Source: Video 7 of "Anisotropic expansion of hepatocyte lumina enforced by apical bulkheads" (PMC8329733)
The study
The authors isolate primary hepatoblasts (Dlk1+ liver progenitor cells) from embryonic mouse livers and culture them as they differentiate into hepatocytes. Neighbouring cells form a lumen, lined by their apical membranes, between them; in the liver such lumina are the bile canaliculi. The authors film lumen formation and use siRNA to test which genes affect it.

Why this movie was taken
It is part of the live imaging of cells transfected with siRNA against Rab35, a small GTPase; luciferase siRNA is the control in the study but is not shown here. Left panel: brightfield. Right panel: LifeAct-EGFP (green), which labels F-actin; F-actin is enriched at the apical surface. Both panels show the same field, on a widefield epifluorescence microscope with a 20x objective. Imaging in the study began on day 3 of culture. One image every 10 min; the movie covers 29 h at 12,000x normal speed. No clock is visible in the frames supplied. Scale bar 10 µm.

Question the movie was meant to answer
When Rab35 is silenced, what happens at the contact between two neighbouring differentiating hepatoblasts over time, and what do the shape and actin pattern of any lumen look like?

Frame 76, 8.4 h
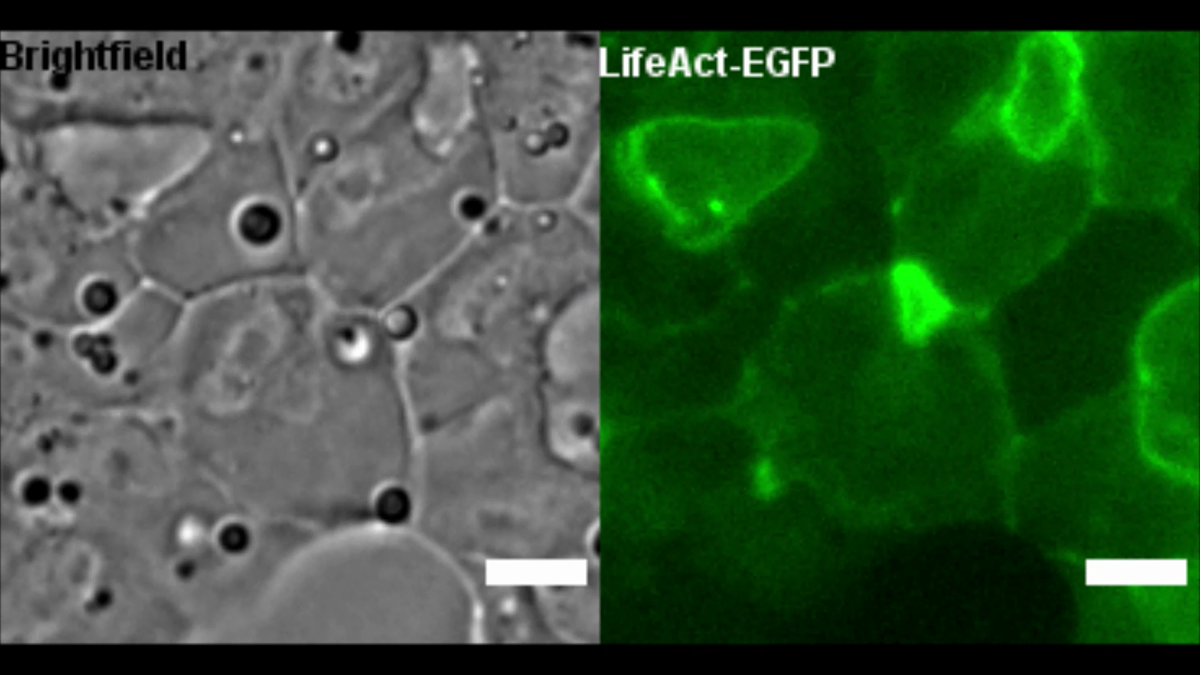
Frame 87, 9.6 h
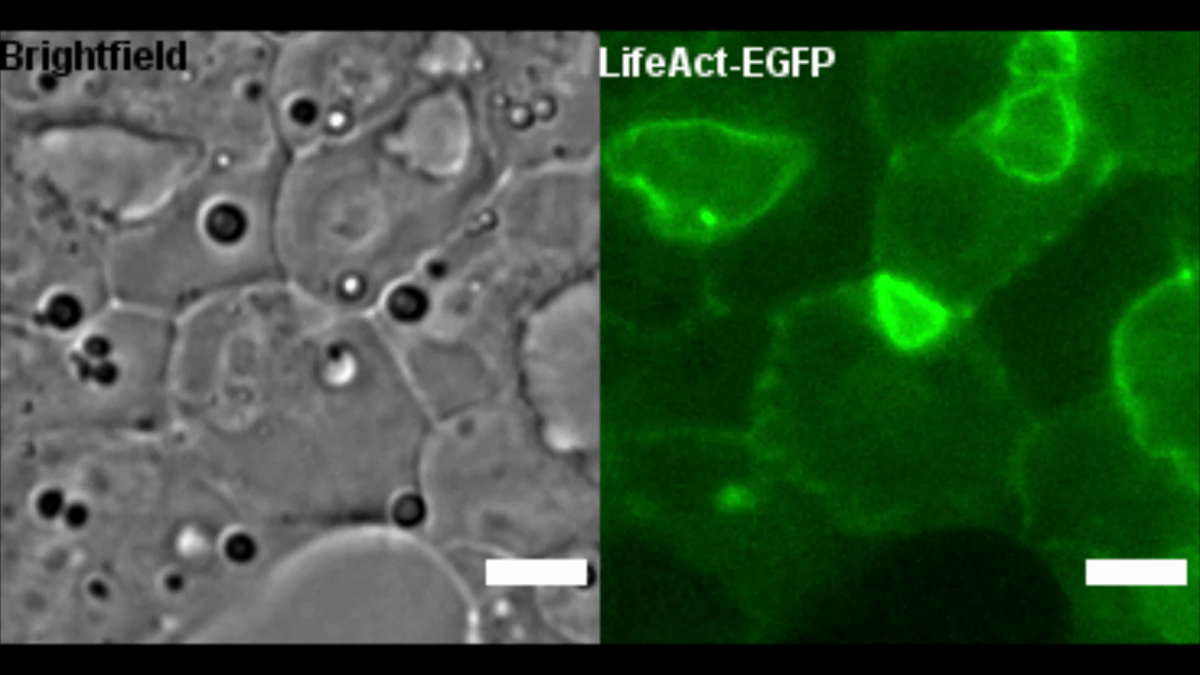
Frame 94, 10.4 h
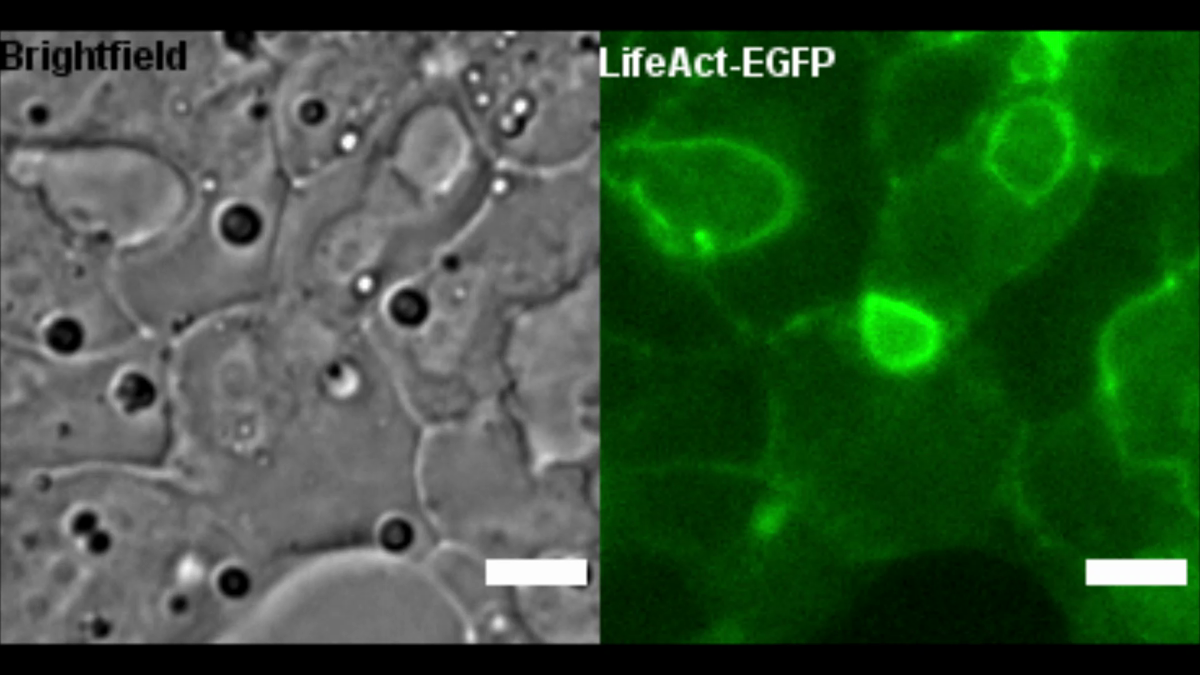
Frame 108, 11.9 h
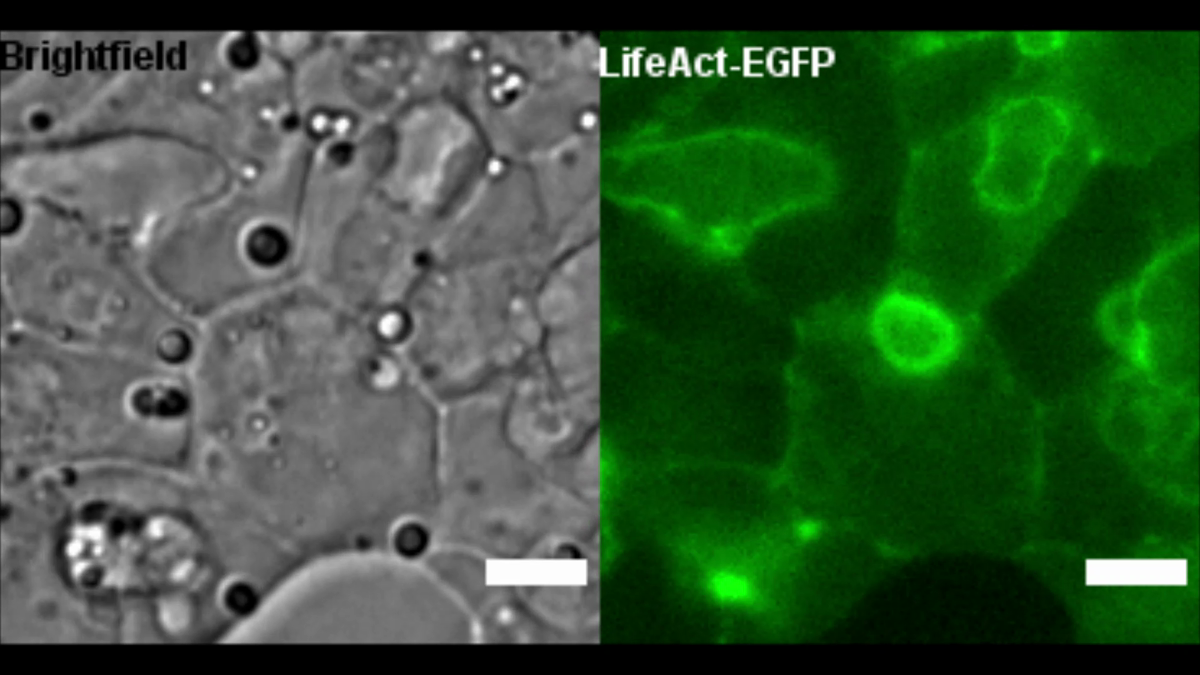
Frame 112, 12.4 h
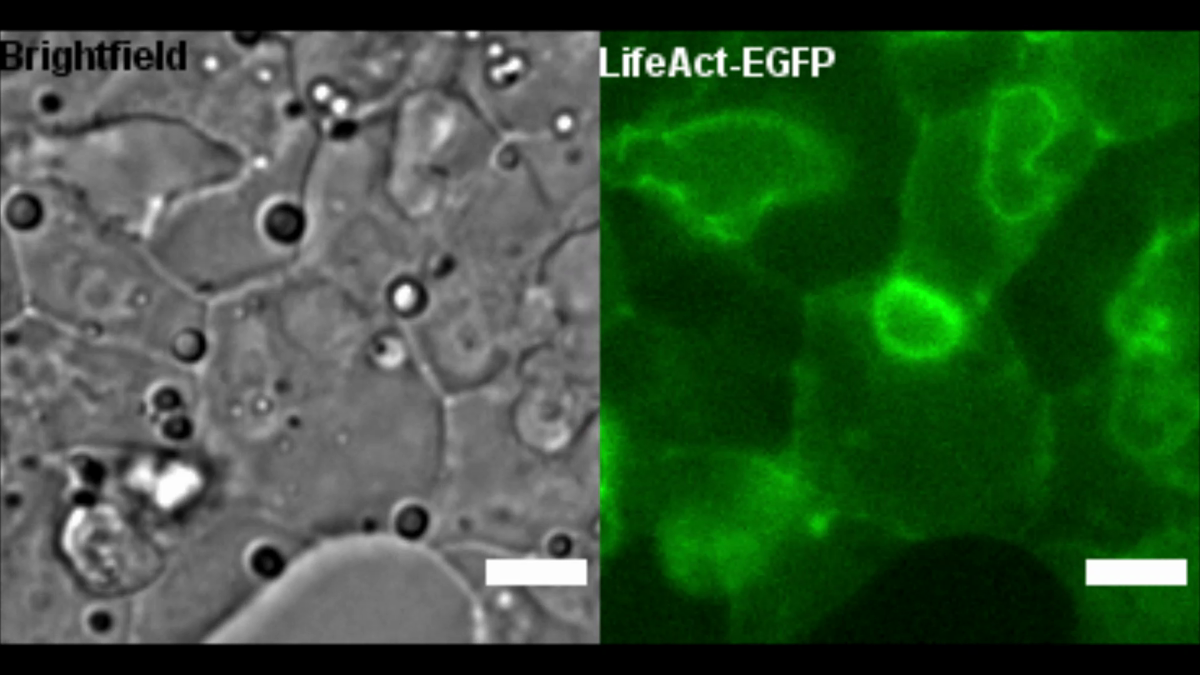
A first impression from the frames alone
A corner lumen lobe seems to be pinched off into the cell and then split in two. Seen: an actin-walled oval bulges into the oval cell, keeps only a narrow neck to a second ring above by 9.6 h, stands alone by 10.4 h, is notched at 11.6-12.4 h, and forms two touching rings by 13.1 h. Known: bile canaliculi under raised pressure can bleb into hepatocytes, and vesicles derived from canaliculi have been described crossing hepatocytes in cholestasis. Inference: the cell may be internalising part of an existing lumen. Together with the later disappearance near the main lumen, this raises the possibility that luminal content is passed through one cell from one lumen to another. A fold out of the plane or an overlapping neighbour could look similar.

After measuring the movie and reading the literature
Lumen pieces appear to detach into liver cells
In one silenced culture a pocket of a cavity between liver cells appears to be cut off into one cell, split, lose its actin coat and shrink, and in one untreated culture a cavity shrank suddenly five times, each time with new vesicles beside it; whether the vesicles carry the cavity's contents was not tested.

No dye, membrane marker or z-stack exists for this movie, so neither closure of the pocket nor its cargo can be proven. What follows is one corner lumen in one silenced cell, plus one lumen in an unsilenced culture.

The first reader said a lobe of the corner lumen was cut off and divided. In projection this is right. The neck narrows from about 5 um at frame 79 to 1.5-2 um at 85, and a gap lasts from frame 94. Actin and brightfield agree. The body is indented and becomes two touching rings at 117-121.

The sequel was missed. Actin flashes, a coat-free vesicle appears, one ring is coated again, and its coat collapses between frames 142 and 144. A vesicle of about 4 um is then seen nearer the central lumen and shrinks to about 1.5 um by 151. A smaller round ran at frames 43-54, so rings separated twice and split once; there the vesicle vanished in one step. Linking vesicles across 10 min is a judgement: contrast jumps and size is not monotonic at 144-145.

Passage into the central lumen is not supported; its area grew without a distinct step.

Video 4 is the main support. New vesicles accompany 5 of 5 area drops of 13-22% in one lumen, where the typical step is 2.5%, with stable focus and background. Over frames 55-106 there were no such drops and no large vesicles. Against this, a low threshold finds four drops, a high one finds six including one without a new vesicle, and at frame 135 small vesicles precede the drop. These vesicles had no actin ring, so the link to Video 7 is an inference. Videos 1, 2, 3 and 8 gave no case in coarse sampling.

Shedding therefore does not require Rab35 loss; whether the long-coated ring does is unknown. The source passages and Figs. 1, 2, 5, 6 and S2 do not describe it, although Figs. 2c and 6a contain unlabelled frames of it.

Inward blebs from pressurised canaliculi are known. What is left as new is spontaneous, repeated apparent detachment and a piece that splits while actin-coated. Pressure as the cause is untested. Luminal dye with confocal stacks in control and silenced cells would decide.

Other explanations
1. Lobe still open to the lumen outside the plane (about 20%). For: one plane, no z-stack; the ring grew from 43.5 to 62.5 um2 during closure, so filling may have continued. Against: a gap from frame 94 onward and the later displacement and shrinkage.

2. Neighbour's protrusion or overlapping cell (about 5%). For: no marker excludes it. Against: smooth bright interior like the parent lumen, and shrinkage without cell debris.

3. A drifting droplet mistaken for the coat-free vesicle of Video 7 (about 20% for frame 144). For: droplets drift over the culture; edge contrast jumps from 21.8 to 37.9 and back to 13.1 at frames 142, 144, 145; the jump to 145 is about 8 um in 10 min; size is not monotonic (4.1 then 4.6 um). Against: no other remnant of the body, and shrinkage near one place over 147-151.

4. Leaving the focal plane instead of shrinking (about 20%; it can coexist with internalisation). For: the frame-52 vesicle is gone in one step. Against: stepwise size loss in Video 4, for example 5.7, 5.6, 4.6, 3.5, 2.2 um.

5. Transfer into the central lumen (about 10%). For: the vesicle ends near it, and its upper actin crescent brightens at 145-148. Against: no merging seen; lumen area 56.8, 61.5, 62.5, 63.1, 67.4 um2 at frames 144-150 lies within a steady rise.

6. Video 4 lumen contracts, and vesicles form separately (about 15%). For: actin area is not volume. Against: vesicles at 5 of 5 drops.

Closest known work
PMC9930133 (opened at the passages on blebs, vesicles and pressure) is the nearest paper opened. Fluid injected into bile canaliculi in culture dilates them by about 20% (n = 9) and then the apical membrane blebs into the cytoplasm. It says such inward blebs are known in cholestatic canaliculi and cites Gupta et al. 2017. Same: direction and cell type. Left as new: no injection or drug, apparent detachment, loss of actin, shrinkage, repeated lumen drops in one untreated lumen, and one split ring.

Gupta et al. 2017, J Hepatol (not opened; cited in PMC9930133). From memory it describes blebs that detach as bile-containing vesicles. If so, detachment itself is not new. A lead, not a test.

PMC6341458, PMC10481669, PMC12185762 (search openings only): bile shunting after duct ligation, bulkheads under impaired flow, and apical macropinocytosis in a crowded epithelium.

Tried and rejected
- Repeated frames: removed; sequence otherwise continuous.
- Passage into the central lumen: no distinct area step.
- Rab35 dependence of shedding: not needed, given Video 4; dependence of the coated ring cannot be told.
- Focus change as cause of the Video 4 drops: not supported.
- Threshold check of Video 4: 4, 5 and 6 drops above 10% at low, middle and high threshold.
- Row-by-row neck width: noisy after frame 87.
- Circle fits: failed at 135, uncertain at 145.
- Video 8 membrane channel: no such ring in coarse sampling, so no membrane test.
- My earlier wording that the shedding may limit lumen size, or bring back the tubular shape, is withdrawn as untested.

